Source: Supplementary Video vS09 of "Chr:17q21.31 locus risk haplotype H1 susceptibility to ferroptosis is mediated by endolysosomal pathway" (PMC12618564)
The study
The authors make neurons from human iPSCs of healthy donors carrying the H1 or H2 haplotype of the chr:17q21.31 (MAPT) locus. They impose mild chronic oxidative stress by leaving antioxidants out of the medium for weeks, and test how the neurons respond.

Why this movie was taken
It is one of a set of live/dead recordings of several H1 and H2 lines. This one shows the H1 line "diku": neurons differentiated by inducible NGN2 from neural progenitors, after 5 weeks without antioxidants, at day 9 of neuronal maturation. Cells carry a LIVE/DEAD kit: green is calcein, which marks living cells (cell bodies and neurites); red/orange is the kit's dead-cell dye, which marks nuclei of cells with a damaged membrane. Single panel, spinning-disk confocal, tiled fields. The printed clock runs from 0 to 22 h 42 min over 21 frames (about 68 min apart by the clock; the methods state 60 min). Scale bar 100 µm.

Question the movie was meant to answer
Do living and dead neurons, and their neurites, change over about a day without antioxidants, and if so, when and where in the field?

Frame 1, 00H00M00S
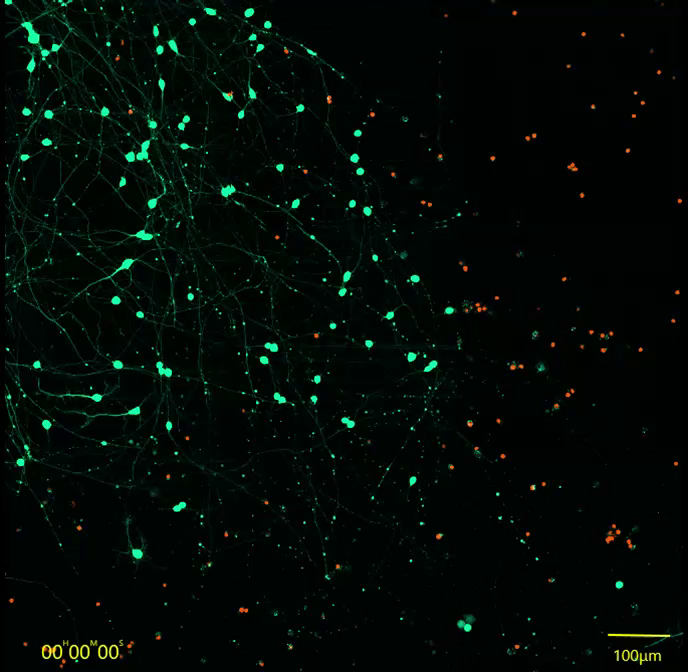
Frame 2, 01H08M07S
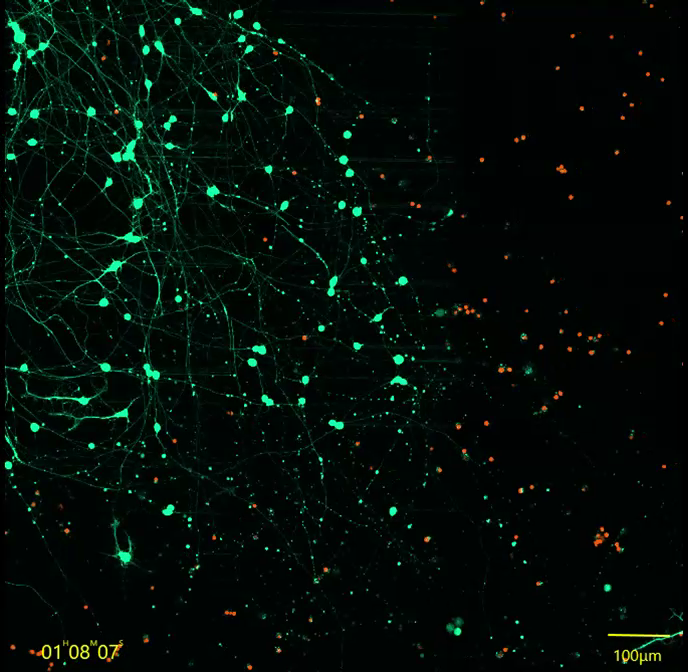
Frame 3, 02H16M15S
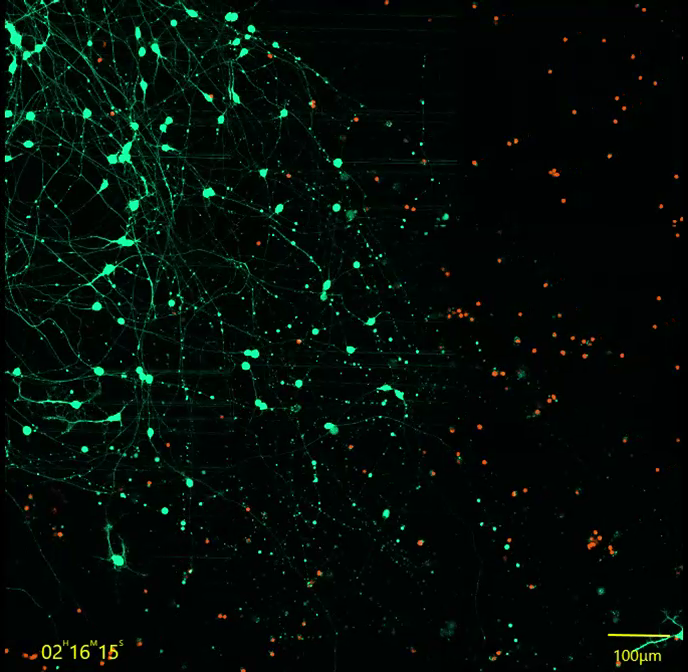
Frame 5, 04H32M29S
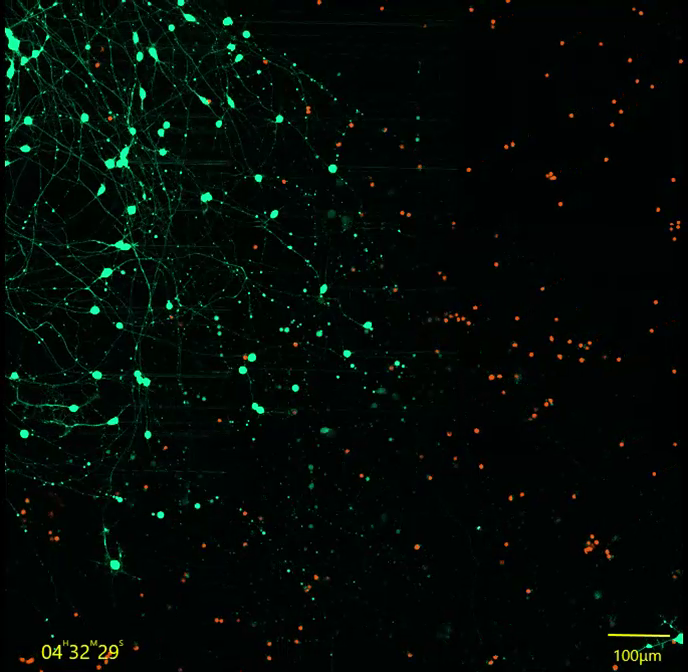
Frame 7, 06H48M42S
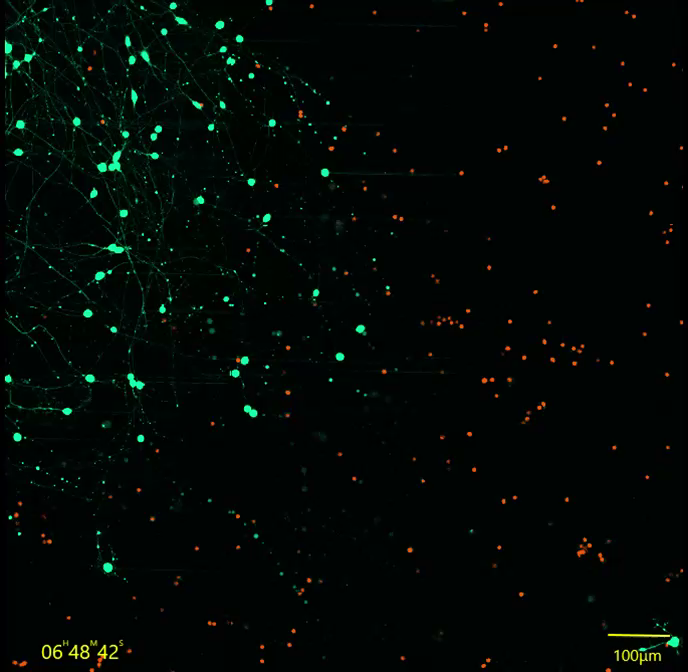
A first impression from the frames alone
A slow-fading neuron can be followed through a staged death, with its nucleus staining about nine hours after dimming. Seen: this cell starts elongated with a long process. The process beads, and by about 8 h the soma is round and bare. It dims clearly by 11 h 21 min, remains a pale disc until about 17 h, and a stained nucleus stands at its site by 20 h 26 min. Inference: a pale unstained disc can be a late but unfinished stage of death. This tempers the earlier contrast with the core, because cells that began fading after 13.6 h were watched for no more than about nine hours. Their missing stain may be limited follow-up rather than a different mode.

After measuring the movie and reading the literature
Some dying neurons fade hours before nuclei stain
One stressed human neuron rounded up, lost most of its "alive" dye and lingered as a pale ball for about eight hours before its nucleus took up the "dead" dye; a minority of other cells did much the same, but most slowly fading cells never stained before filming ended.

What cannot be tested comes first: with no membrane reporter, z-stack, longer recording or inhibitor, the cause of the pale stage is open, and the figure panel for this movie (Fig S1H) could not be opened.

The observation itself holds for one neuron. After registration on dead nuclei the cell at (265,215) is continuous in all 21 frames. It is a spindle at first, nearly round by 9 h, and then a crisp pale disc. Calcein passes half its level near 10.9 h. Red stays at background to 18.2 h, appears at 19.3 h and is strong by 20.4 h at the disc centre. The lag is about 8 h from half loss, 9 h from visible dimming. Beading is clear in neurites around the cell; ownership of the long neurite is not proven. The same late-stain rule hits 1.5% of offset positions against 21% of real cells.

How common is it? Automated staining at least 4 h after half loss: 12 of 57 tracked cells, but only 3 of 30 slow faders. By eye about 5 of the 12 show a pale remnant followed by a red nucleus; others are weak, duplicated or debris. Nine of the 12 had lost most green abruptly, so late stain does not need a long pale stage. Two more H1 lines repeat it (lepk 3/27, yemz 9/49, about 5 clean); the H2 hit in qolg is false. A pale unstained disc can therefore be an unfinished death. That most such discs would end this way is not shown: 23 of 30 never stained here.

Can short follow-up explain the unstained core? In part. Twelve of 33 unstained cells dimmed after 13.6 h and cannot be judged; 21 were watched at least 9 h past half loss. Allowing for incomplete follow-up, cells at left stained less than expected (9 vs 15.9, p 0.0035), also at matched dimming times (4/17 vs 7/10). But the split straddles a tile seam, stained nuclei at left are dimmer, the corner-distance split is weaker at low threshold, and three other movies show no left/right effect, though their layouts differ. Slower staining, an optical effect and a different death mode all remain.

The paper reports swollen round somata and wave-like spread; the passages I read give no interval between the dyes. Staged permeabilisation with delayed dye entry is known in ferroptotic fibroblasts (PMC8167089) and macrophages (PMC10987646). What is left as new is small: an hours-long gap between the dyes in a minority of these neurons.

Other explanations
(1) Nucleus of a neighbour: for this cell about 3% (registration, central position, offset control 1.5%). For other automated hits it does occur: qolg's only case and at least one here are false. (2) Bleaching: cells dim at different times while neighbours stay clipped; may shape the slow tail; 10% as main cause. (3) Defocus or detachment in a single plane: unlikely for this cell (crisp, fixed disc, sharp nucleus); untested for core discs. (4) Dead-dye exhaustion: against, since R reaches about 235 after 19 h; weaker access or signal in the core not excluded: final stained nuclei have median red 63-74 at x<196 vs 111-117 at x 196-392, which could hide stain, although the left deficit persists at threshold 10 (z -3.2). (5) Tile effect on the core/margin contrast, about 35%: 3/14 at x 150-229 vs 7/11 at x 229-310 straddles a seam. (6) A core death mode without rupture: about 15%, cannot be tested in 22.7 h.

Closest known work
Nearest opened: PMC8167089 (passages): single NIH-3T3 cells in ferroptosis, ordered Ca2+ rise, rounding, then PI entry with t50 lags; Ca2+ rises hours before membrane breakdown in bulk. Same: staged, delayed dye entry after rounding. Differs: fibroblasts, drug-induced, no calcein-loss lag. PMC10987646 (opened, passages): ballooning, then small lesions passing small molecules, then rupture; macrophages and HeLa. PMC10657445 (opened, passages): permeabilisation after metabolic death, triggered by swelling. PMC6026021 (opened, keyword search found nothing): dying human motor neurons; abstract reports intermediate stages. PMC5675397 (search result only): calcein+/PI- stage in Leishmania. Left as new: only the hours-long calcein-loss-to-ethidium interval in a minority of these iPSC neurons.

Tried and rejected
Against my reading: (a) green lost together with red onset is not general: in the 12 late-stainers here median residual green is already 0.11 five frames before stain and 0.06 at stain; minimum frame ratio before stain 0.38-0.54 (n=4) vs median 0.62 in unstained discs, 35% of which also fall below 0.5; yemz stained 0.12-1.03 vs unstained 0.51. (b) Slow-fading cells stain LESS than abrupt ones: 7 vs 13.2 expected, p 0.007 (qolg p 0.01; lepk 0.38, yemz 0.24), mixed up with position. (c) Left/right contrast absent in lepk, yemz, qolg (p 0.31, 0.85, 0.28), though their cores lie differently. (d) Distance from corner instead of x: z -1.66 at threshold 10, -2.36 at 15, -2.67 at 25, -2.77 at 35; top/bottom split z -0.38 to -1.45. (e) qolg late case false; two main hits are one object. Only the 'censoring explains everything' reading was rejected.

